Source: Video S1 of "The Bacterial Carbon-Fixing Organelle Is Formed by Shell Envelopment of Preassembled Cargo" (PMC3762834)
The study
The authors use live-cell fluorescence microscopy of the rod-shaped cyanobacterium Synechococcus elongatus PCC 7942 to study how carboxysomes are made. Carboxysomes are protein-shelled compartments, about 100 nm across, that hold the carbon-fixing enzyme RuBisCO.

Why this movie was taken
It follows RuBisCO in growing cells over many hours. Cells carry an extra, IPTG-inducible copy of the RuBisCO subunit RbcL fused to GFP, besides untagged native RbcL. Green is RbcL-GFP; red is phase contrast, in which cells look dark. Imaging began about 1 hour after induction, so carboxysomes made earlier may be unlabelled. The IPTG dose for this movie is not stated. Single panel; cells were imaged on agarose pads. Frames are 5 min apart; the printed clock runs from 0.00 to 33.12 hrs. Scale bar 2 µm. White asterisks were added by the authors about 2 µm above carboxysomes of interest, some 24 frames before the moment they wish to show.

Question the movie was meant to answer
Where and when do RbcL-GFP foci appear in the cells, and how do their number, shape, brightness and position change over time?

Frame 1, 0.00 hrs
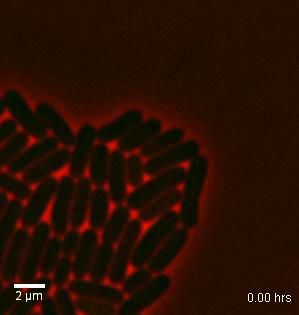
These rod-shaped *Synechococcus* cells live by photosynthesis and fix carbon in carboxysomes. Bicarbonate pumped into the cytosol enters the protein shell, where carbonic anhydrase converts it to CO2 beside densely packed RuBisCO, which favours carboxylation over the wasteful reaction with oxygen. In other work, each cell holds a few carboxysomes spaced along its long axis, so that both daughters usually inherit some. Here, induced RbcL-GFP should join native RbcL in the enzyme, so newly made or still-loading carboxysomes should light up as foci. The experiment asks where such foci arise, and whether they appear one by one or grow from existing ones.

About an hour after induction, the cells show no RbcL-GFP foci, only a very faint, even signal that could be background or a little dispersed fusion protein. Tagged RbcL has probably not yet accumulated, folded and matured enough to be seen. The cells almost certainly already contain carboxysomes, since they depend on them in ordinary air, but those were built from untagged RbcL and are invisible here. The cells lie side by side at the edge of a packed microcolony, from about 2 to 5 µm long, as expected of an unsynchronised population at different stages between divisions.

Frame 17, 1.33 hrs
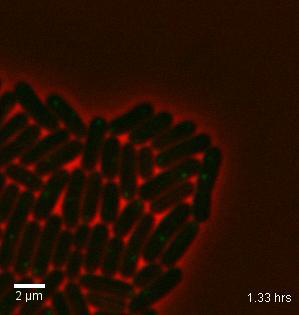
The cells have now made enough RbcL-GFP to see, and they gather it at discrete points instead of filling the cytosol. The first clear foci appear at about 0.9 to 1.1 h, in the outermost cell and its neighbour. Both persist and brighten, and by 1.33 h several other cells show a faint focus, usually one, near a pole or partway along the cell. Most cells still show none, probably because expression and assembly timing vary.

With so little diffuse signal, new RuBisCO is probably captured soon after it is made. In other work, CcmM gathers RuBisCO into a dense, nearly immobile core before the shell closes [PMC8580825]. If the older carboxysomes freely exchanged subunits, several spaced foci should brighten together in each cell. The sparse foci instead favour a few sites still loading, though weak signal may hide others and misfolded aggregates are not excluded.

The outermost cell now has a waist near its middle, so it is probably dividing, with its bright focus in one half.

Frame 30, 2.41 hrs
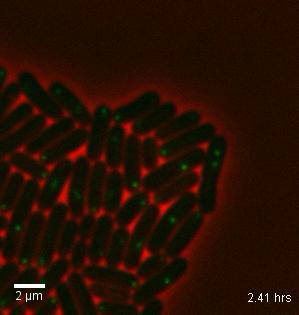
The cells are still concentrating RbcL-GFP at a few sites, so assembly is outpacing any build-up of free enzyme. Foci already present, such as those in the outermost cell's neighbour and at one end of an interior cell, persist and brighten, while cells that looked empty gain a focus, often close to a pole. Most labelled cells still have only one or two, which again suggests that few sites accept new RuBisCO, although dim ones could be missed.

The outermost cell now has a clear second focus, seen by about 1.66 h, poleward of the first in the same half. It stays within roughly 1 µm of the first, and both remain bright. The second could be an independent assembly site, a faint older one reaching visibility, or a product of the first; no split was seen. The other half has no visible focus, so a division at the persisting waist would leave that daughter without labelled carboxysomes, though probably with unlabelled ones.

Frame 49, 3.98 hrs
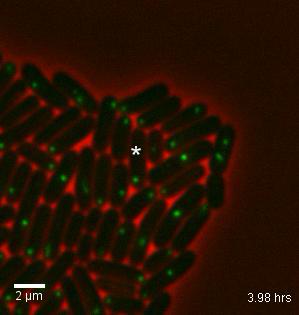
RbcL-GFP is now collecting into compact, brighter foci in most labelled cells, and in some the early stages are visible. Two interior cells that held only dim, loose patches at 2.41 h each have a sharp focus by about 3.7 h. One of these patches shifted toward the nearer pole as it tightened. This fits RuBisCO gathering first and becoming packed, probably by CcmM, before a shell closes around it. The focus the authors marked, near one pole of an interior cell, brightens but stays single.

A few cells already stretch their cargo instead of rounding it up. By about 3.7 h the inner focus of the outermost cell is some 0.8 µm long, and one interior cell holds a bar of similar length; a neighbour shows a weaker streak along its length. These may be continuous cargo not yet cut into carboxysome-sized units.

The outermost cell has pinched deeply and bent at its waist, so division is finishing or complete. Both bodies went to one daughter, about 1 µm apart, and the other still shows none. The labelled sites are thus shared unevenly, probably because so few exist; older, unlabelled carboxysomes may supply the dark daughter.

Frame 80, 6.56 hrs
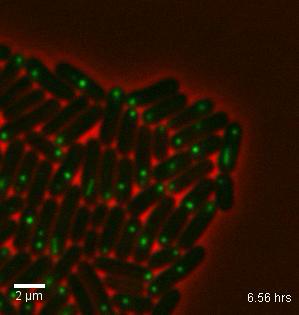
Most cells are still packing RbcL-GFP into compact foci, but a few keep building it into bars. The weak interior streak strengthens into one, and in the outermost labelled daughter the inner body lengthens from about 0.8 to 1.0 µm while its poleward neighbour stays round. Bars may form where RuBisCO cargo accumulates faster than shells close around it; in other work, mutants lacking the shell-vertex protein CcmL make rod-like carboxysomes [PMC3425506]. Tagged-protein fibres remain possible.

The marked interior cell now shows what its marker was probably for. Its bright focus stays single until about 5.0 h, then a faint haze trails from it toward the nearer pole, and by 6.56 h some of that haze is gathering about 0.5 µm away. Cargo spreading from a persistent focus and then collecting beside it fits budding, though new assembly next to the old site could look the same.

A nearby cell gives a warning. A dim body appears almost 1 µm from its focus at about 4.6 h, closes to about 0.5 µm, swings to the other side of the focus by about 5.4 h, and ends about 1.7 µm away. Labelled bodies can roam, so nearness alone cannot prove descent. The formerly dark outer daughter gains a faint focus, showing it can make labelled RuBisCO.

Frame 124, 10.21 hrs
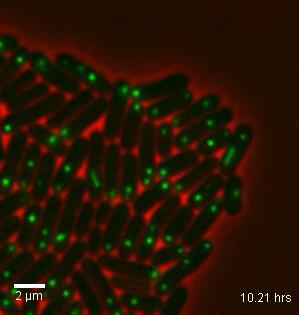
Cells are adding RbcL-GFP sites one at a time beside existing ones, and the marked short cell near the outer edge gives a clear view of it. Its single bright focus elongates at about 9.4 h; by 9.5 h a dim blur lies about 0.7 µm away on the poleward side, and by 9.6 h it is a separate faint spot about 1.3 µm off, where it stays. Elongation followed by departure within about 20 minutes fits a small bud leaving a persistent parent, though no thread is resolved. The cell marked earlier has finished the slower version: its haze became a distinct focus about 0.65 µm from the bright one by about 7 h and matched it in brightness by about 10 h, so the newcomer was still loading.

One interior bar collapses. It shortens from about 1.1 to 0.5 µm between 8.2 and 8.7 h while its total signal stays about the same and its peak nearly doubles. It then rotates through a large angle without lengthening again, so its cargo condensed and did not merely turn end-on. Another interior bar reverses its tilt as one body, and the outermost bar persists.

Two constricted cells have separated, and each daughter carries at least one labelled focus. The formerly dark outer daughter's focus brightens near midcell.

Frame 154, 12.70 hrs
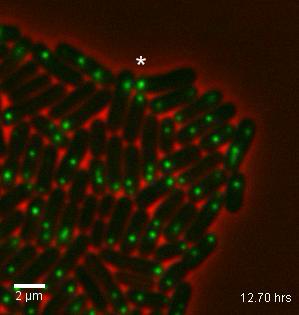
Cells are dividing around their assembly sites and passing large RbcL-GFP bodies on whole. The interior cell with the bar has separated into two, and the entire bar went to one daughter, leaving the other with no visible label. From about 11.3 h one end of this bar brightens, and by 11.9 h it is a bright head with a thinner tail. The tail then shortens, and at 12.70 h a dimmer lobe still touches the head, so its cargo is probably being drawn into compact units. The outermost bar bends sharply between about 12.0 and 12.5 h without breaking. Both changes weaken the idea of rigid fibres, but no separate focus has clearly come off either bar.

An interior cell with one polar focus gains a dim companion about 0.5 µm away on the poleward side, faint from about 10.5 h and clear by 12.5 h, repeating the dim-beside-bright pattern. The long lower-edge cell appears to be pinching so that one half gets one focus and the other two.

The authors' new marker points to a bright polar focus in an upper-edge cell. It is still the only labelled site there, so whatever they wish to show is probably still to come.

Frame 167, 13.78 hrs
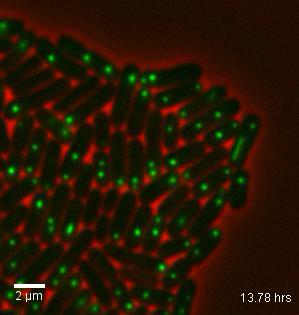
The marked upper-edge cell now shows what its marker was probably for: a second assembly site beside an established one. Its bright RbcL-GFP focus bulges toward the pole at about 13.0 to 13.2 h, and from 13.3 h a dimmer focus lies separately about 0.5 to 0.65 µm away on the poleward side. The unequal brightness argues against an even split. A small bud leaving a persistent parent fits better, though independent assembly at the pole remains possible.

The daughter that inherited the interior bar now has two units. The lobe touching the bright head at 12.70 h loosens, tightens into a distinct focus by about 13.3 h, and lies roughly 0.7 µm away at 13.78 h. A continuous body has therefore been divided unevenly into a bright focus and a dimmer one. This is a good sign that cargo can be split, but it is a bar breaking up, not an ordinary carboxysome budding.

The outermost bar is again straight and continuous, about 1.5 µm long, so its bend at 12.0 to 12.5 h was not a break. A body that bends and recovers is flexible rather than stiff. An interior cell divides with both foci in one daughter, leaving the other unlabelled.

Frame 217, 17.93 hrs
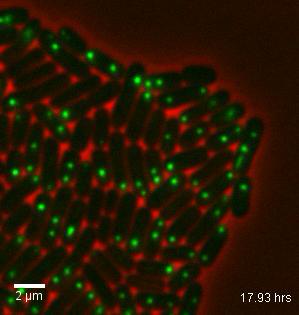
The outermost cell's bar now gathers its cargo into a compact head, probably the event its new marker announced. The bar is thin, straight and about 1.6 µm long at 15.9 h; a round spot forms at its midcell end from about 16.3 h, and by 17.93 h a bright focus sits there with a dimmer tail still reaching toward the other pole. The interior bars formed compact ends in the same way. Continuous cargo can evidently be drawn into carboxysome-like foci, probably by CcmM packing with shell closure to follow.

The pair made from the interior bar does not stay apart. Its dimmer unit drifts to about 1 µm and loosens by about 15 h, then returns from about 16.2 h and fuses with the bright focus or overlaps it by about 16.8 h. A visible separation is thus not proof of a finished carboxysome.

The interior cell with the polar pair keeps it, still about 0.4 to 0.6 µm apart, and the dimmer focus has caught up in brightness. In the marked upper-edge cell, the small focus also matches its partner by about 15.5 h, so both newcomers were still loading; division leaves both foci in one daughter and none visible in the other. A neighbour's loose patch condenses near a pole by about 15.9 h.

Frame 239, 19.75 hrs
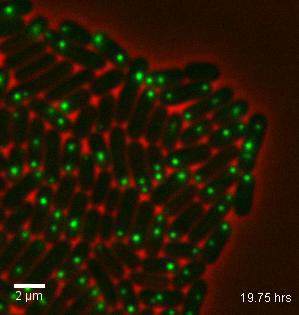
The outermost cell is finishing the conversion of its RuBisCO bar. The bright midcell focus keeps gaining signal while the attached tail dims and shortens, and from about 18.8 h the remainder lies as a small separate patch roughly 0.6 µm away on the side of the sister cell. The pieces described at 17.93 h were therefore still joined then, and even now a thin link could be missed.

The short cell that inherited the interior bar shows how reversible such separation can be. Its bright focus looks elongated at about 18.5 h, releases a dim spot about 0.5 µm away at 19.0 to 19.3 h, and is a single elongated body again by 19.4 h. The dim unit seen there earlier probably never disappeared but sat against or behind the bright one.

In a long interior cell, a dim RbcL-GFP focus appears about 0.6 to 0.7 µm from the bright polar focus by about 19.4 h. It could be a bud, but no connecting thread is resolved and separate nucleation could look similar.

One neighbouring cell's weak focus fades and spreads, perhaps because it loosened or left the focal plane.

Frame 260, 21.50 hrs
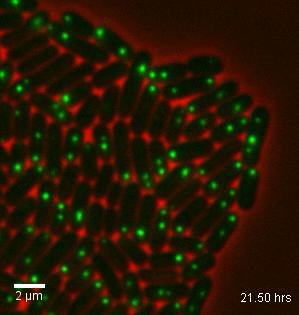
The short cell that inherited the interior bar again shows two labelled bodies. Its compact focus elongates at about 20.9 h, becomes a touching pair by 21.25 h, and by 21.50 h forms two unequal foci roughly 0.5 µm apart, the dimmer one toward midcell. Alone, this would look like a small bud leaving a parent within about 35 minutes. But a dim unit split from this same focus at about 13 h, drifted off and returned, and a dim spot showed briefly again at 19.0 to 19.3 h. The simpler reading is that an existing partner has moved out from against or behind the bright focus, so this is not a clean birth of a carboxysome. Repeated fusion and renewed budding remain possible.

The outermost cell keeps its bright focus and the dimmer material beside it, which now looks more compact, so condensation probably continues, though a thin link cannot be excluded. The dim focus near its outer pole, present since the first hours, is still there.

At the upper edge, the daughter that inherited no visible label shows one very faint focus from about 21.0 h. Labelled assembly evidently does not require a visible parent, but an unlabelled carboxysome or undetected cargo could have seeded it.

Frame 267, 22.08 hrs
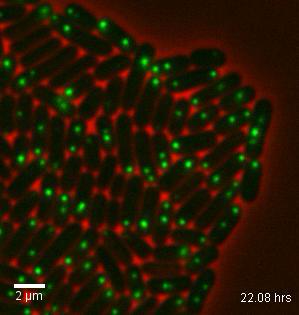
The labelled sites mostly keep their partners, and nothing clearly new forms in this half hour. In the short interior cell, the dimmer RbcL-GFP body wanders between about 0.6 and 0.4 µm from the bright one and gains little brightness. It is a distinct body in most frames, but having rejoined the bright focus before, it may do so again. Another interior cell's near-touching polar pair, already separate for many hours, also holds at about 0.5 to 0.6 µm.

RuBisCO does not always look compact. In a cell near the upper left of the colony, two dim foci blur into one broad patch by about 21.9 h and remain so. Their cargo may have loosened or rejoined before being sealed in shells, but movement out of focus could look similar, although an adjacent cell's focus stays sharp.

The outermost cell's bright focus and the dimmer material beside it remain close together, so their separation is still unproven. The upper-edge daughter's faint focus has brightened only slightly.

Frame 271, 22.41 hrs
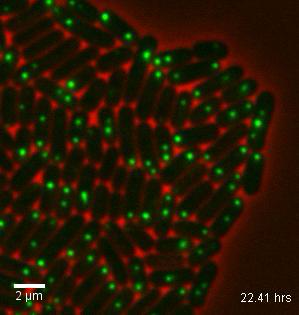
The system mainly reveals more compact RuBisCO than the last frame suggested. In the upper-left cell whose two foci had blurred into a patch, two RbcL-GFP foci are distinct again by about 22.2 h. Loose patches in a few other cells sharpen over the same interval, so my earlier suggestion that cargo had loosened or rejoined is weakened. Movement in depth is the simpler explanation, though rapid recondensation remains possible.

In the outermost cell, the dimmer material becomes a more distinct spot, and its distance from the bright focus widens unsteadily to roughly 0.8 to 0.9 µm. This strengthens the case that the old bar has separated into units, perhaps as shells enclose pieces of cargo. The short interior cell's dim body stays within about 0.7 µm of its bright partner and does not brighten clearly.

Another interior cell's bright body, about 0.6 µm long and half as wide, is the remnant of the bar that collapsed near 8.5 h. It has kept this slightly elongated form for some 14 hours, so it is a stable, oversized condensate or a tight cluster, and not an early bud. The upper-edge daughter's faint focus is nearly unchanged.

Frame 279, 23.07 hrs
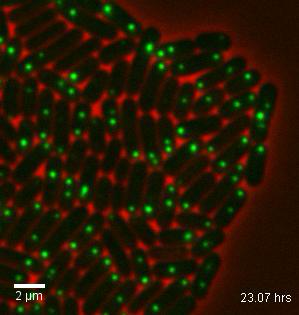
The labelled sites mostly hold steady, and the slow steps of assembly probably outlast this 40-minute interval. In the outermost cell, the dimmer RbcL-GFP material moves back to within about 0.6 to 0.7 µm of the bright focus. The widening I described at 22.41 h was therefore not steady separation. The units may still be tethered, or be distinct carboxysomes jostling in the cytosol, and changing tilt could also alter the gap.

The compact remnant of the collapsed bar tilts as one body and keeps its length, about 0.6 µm, without releasing anything. Large cargo that has condensed is evidently not being divided further here, whether because it is sealed or because shell proteins are short. The short interior cell keeps a dim body about 0.6 µm from its bright one, without clear brightening; that fits a site that loads slowly.

The neighbouring interior cell has only a very faint spot near one pole. It has been there since about 18 h and is no brighter now. No labelled parent is visible, so it may be slow new assembly, or an older unlabelled carboxysome taking up a little tagged RuBisCO.

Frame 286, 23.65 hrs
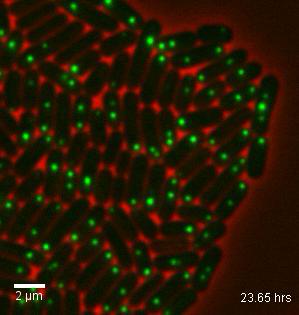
The labelled sites are mainly shifting position, and no new RbcL-GFP focus clearly forms in this 35-minute interval. In the outermost cell, the gap between the bright focus and the dimmer material reopens to about 0.8 µm. This back-and-forth fits separate carboxysomes jostling, or units held by a thin tether, better than steady separation.

The compact remnant of the collapsed bar looks a little rounder, about 0.5 µm long, and still as bright, and has released nothing. Its cargo may have tightened slightly, or it may have tilted in depth.

In the short interior cell, the dim body moves out to about 0.9 µm from its bright partner near 23.3 h, then sits at about 0.7 to 0.9 µm, without clear brightening. The near-touching polar pair in another interior cell swings from lengthwise toward crosswise but stays close, consistent with linked or confined neighbours. The faint polar spot in the neighbouring cell persists but does not brighten, so it is probably real but loading slowly, if at all.

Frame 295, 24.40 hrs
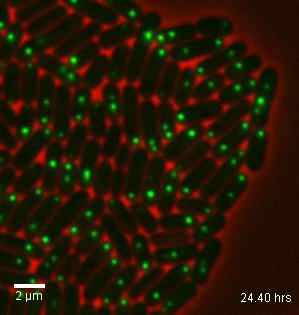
The labelled carboxysome sites are mostly jostling, with no clearly new RbcL-GFP focus and no completed division. In the outermost cell, the dimmer material closes from about 0.8 to 0.7 µm from the bright focus, another approach after repeated separations. Such reversals fit neighbouring carboxysomes confined in crowded cytosol, or pieces still held by a thin tether, and do not show steady movement apart. The faint spot on the other side of the bright focus is not new: it is the cell's old outer-pole focus, present since about 1.7 h and still dim, so it has loaded little while the bar took up most of the cargo.

The near-touching polar pair in an interior cell swings back toward lengthwise while staying about 0.45 µm apart. Two units that turn but do not drift apart are probably linked, or simply trapped against the pole. The short interior cell's dim body comes back from about 0.85 µm toward its bright partner.

In a lower-left interior cell, one broad patch now looks like two dim spots about 0.5 µm apart. Its cargo may be condensing into separate units, but a change of focus could look the same, so this needs to persist.

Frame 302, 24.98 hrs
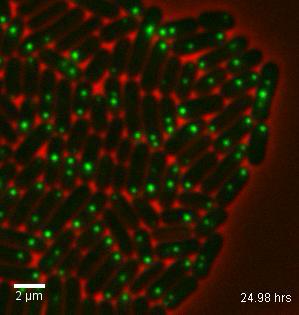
The labelled carboxysome sites are still moving over short distances rather than multiplying, and neither a new RbcL-GFP focus nor a completed division is clear in this 35-minute interval. In the short interior cell, the dim body closes from about 0.6 to 0.45 µm from its bright partner, and near 24.9 h the two almost touch. This is another of several approaches since they first separated, two of which ended in apparent fusion. The two may be separate shells jostling in crowded cytosol, still joined by cargo too thin to resolve, or shifting in depth.

The near-touching polar pair keeps its spacing of just under 0.5 µm and now barely turns, consistent with linkage or confinement at the pole. In the outermost cell, dim material remains beside the bright focus, about 0.6 µm away, and the old outer-pole focus persists without clearly loading more RuBisCO. The two spots in the lower-left cell remain too blurred to confirm condensation.

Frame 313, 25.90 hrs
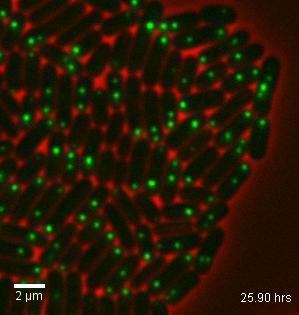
The unequal pair of RbcL-GFP bodies in the short interior cell moves apart again. The two stay about 0.4 to 0.5 µm apart until roughly 25.5 h. The dim body then moves past midcell into the other half, and about 0.9 µm separates them by 25.90 h. The pair reached a similar spacing at about 23.4 h and about 1 µm at 14 to 16 h, and came back each time, so one more widening does not prove lasting independence. It does favour two separate bodies that jostle, although a cargo thread too faint to detect remains possible. In other work, the ParA-type ATPase McdA, with McdB, spaces carboxysomes along the cell [PMC6328274]; similar positioning could act here. The dim body still has not brightened, so separation does not seem to depend on loading as much RuBisCO as its partner.

The near-touching polar pair stays only about 0.5 µm apart, suggesting continued linkage or confinement. In an upper-left cell, a dim focus instead approaches its bright neighbour, from about 1.2 to 0.6 µm, so proximity alone cannot prove recent budding. The outermost cell's material remains clustered.

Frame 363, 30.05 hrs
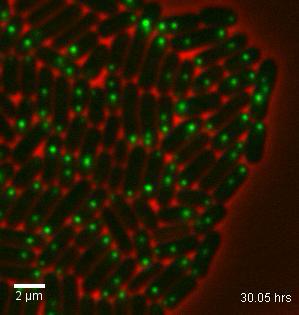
Growth is nearly at a standstill, but the cells still move RbcL-GFP cargo and load new sites. Over these 4 hours most cells barely lengthen, the colony edge does not advance and no division is clear. Limited light or nutrients, or imaging stress, could be responsible.

An interior cell with one bright polar focus builds a second. The newcomer is barely detectable at about 26 h, clear by about 27.1 h, and brightens slowly in place. It lies 2.0 to 2.4 µm from the bright focus, near the opposite pole, from the moment it can be seen. With no split and no passage between them, assembly away from the parent, or tagged RuBisCO entering an older carboxysome, fits better than a released bud.

In the outermost cell the balance of cargo reverses between about 26.5 and 28.4 h. The bright midcell body falls to about half, while the dimmer body on the side of the sister cell brightens and becomes the stronger of the two. Cargo may have passed between units that are still connected, though a tilt in depth could contribute.

The short interior cell's pair keeps about 0.7 to 1.0 µm, dipping to about 0.6 µm near 28 h. The near-touching polar pair stays about 0.5 µm apart, still suggesting linkage or confinement.

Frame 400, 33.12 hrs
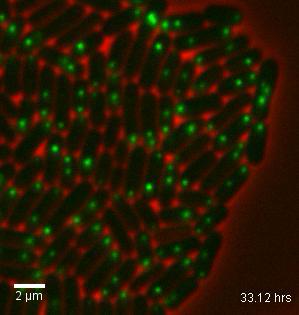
The colony remains nearly arrested, and its last 3 hours show established RbcL-GFP sites repositioning, with no clear division. One tilted interior cell swings upright into a gap between neighbours, probably under slight residual pressure in the packed colony.

In the short interior cell that inherited the bar, the spacing of the unequal pair grows from about 0.9 to 1.3 µm by 31.2 h and holds there, the widest it has been. That supports separate bodies, perhaps spread by ParA-type positioning. The dimmer one then fades and blurs near the end, when foci across the colony dim and cell edges soften together, so loss of focus is the likely cause. In the long interior cell, the second focus goes on brightening near the far pole until about 32 h, so loading continues without growth. A pair in an upper-left cell draws closer, so positioning is uneven. The polar pair turns but stays about 0.5 µm apart, still suggesting linkage or confinement. The outermost bar's material remains a short string.

Overall, sites appeared one at a time, often beside a bright focus. This favours stepwise assembly with budding from existing carboxysomes in some cells, but other foci arose far from any labelled site and some pairs rejoined, and no connecting thread was resolved.

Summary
*Synechococcus* packs newly made RuBisCO into a few compact sites, where a dense core and protein shell should form carboxysomes. Cells showed no RbcL-GFP foci at 0 h. The first clear ones appeared at about 0.9 h, and over the next few hours many cells gained one or two. Some foci condensed from loose patches, as by 3.7 h. Existing foci brightened while new ones appeared singly, often within about 1 µm of a bright focus. Clear foci in view rose from about 20 at 2.4 h to about 50 at 6.6 h and 80 by 20 h, then levelled off near 100 by about 25 h, partly because more cells slid into view.

A few cells built bars from about 3.7 h, and the three followed all became compact foci: one collapsed at 8.2–8.7 h, one formed a head and a smaller unit at 11.3–13.3 h, and the outermost did so at 16.3–18.8 h.

Slowly growing cells divided and shared labelled sites unevenly, leaving some daughters with none visible; one such daughter had a focus by 6.6 h. Expansion was close to zero from about 21.5 h, yet sites still moved and a few still loaded.

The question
The movie answers this partly. RbcL-GFP foci arise from about 0.9 h at a few points, near poles or partway along cells, and increase stepwise. The best evidence for budding comes from cells the authors marked. In one, the focus elongates at 9.4 h and a dim spot lies 1.3 µm away by 9.6 h. In another, haze trails from the focus at about 5 h and becomes a second focus 0.65 µm away by about 7 h. In a third, a bulge becomes a separate spot 0.5–0.65 µm away at 13.0–13.6 h. The later two newcomers grow as bright as their partners.

This favours budding from an existing carboxysome, but not everywhere. The split seen at 20.9–21.5 h is not a clean birth, because that bar-derived pair had already separated at 13 h and rejoined. Another focus brightens from about 26 h some 2 µm from the only labelled site. First foci show no labelled parent, no connecting thread is resolved, and overlap in depth remains possible. Shell closure is not labelled.

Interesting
1. Two short interior cells, about 1.5 µm long, stay short and without clear foci from 0 to 33 h while neighbours grow and label. They may lack working carboxysomes, or be dormant or dead. The lack of growth is fairly certain, its cause is not. Test with viability dye, chlorophyll fluorescence and a shell marker, and try rescue with high CO2.

2. Bars become foci. One shortens from 1.1 to 0.5 µm in about half an hour with its total signal unchanged, then stays a 0.5–0.6 µm body for 20 hours. Condensation is fairly certain; what limits further division is not. Shell supply is one candidate, since cells lacking the vertex protein make rod-like carboxysomes [PMC3425506], and tagged-protein fibres are another. Test by co-imaging a shell protein, varying induction dose and shell expression, and using electron tomography.

3. One polar pair turns but stays about 0.5 µm apart from about 12.5 to 33 h, while a bar-derived pair separates, rejoins and finally spreads to 1.3 µm. Unfinished separation or polar trapping could explain the first. I am fairly sure of the persistence, not of linkage. In other work, carboxysomes cluster without McdA or McdB, and incomplete detachment after biogenesis was suggested as one reason [PMC6328274]. Test by photobleaching one focus, super-resolution imaging, and *mcdA* deletion.

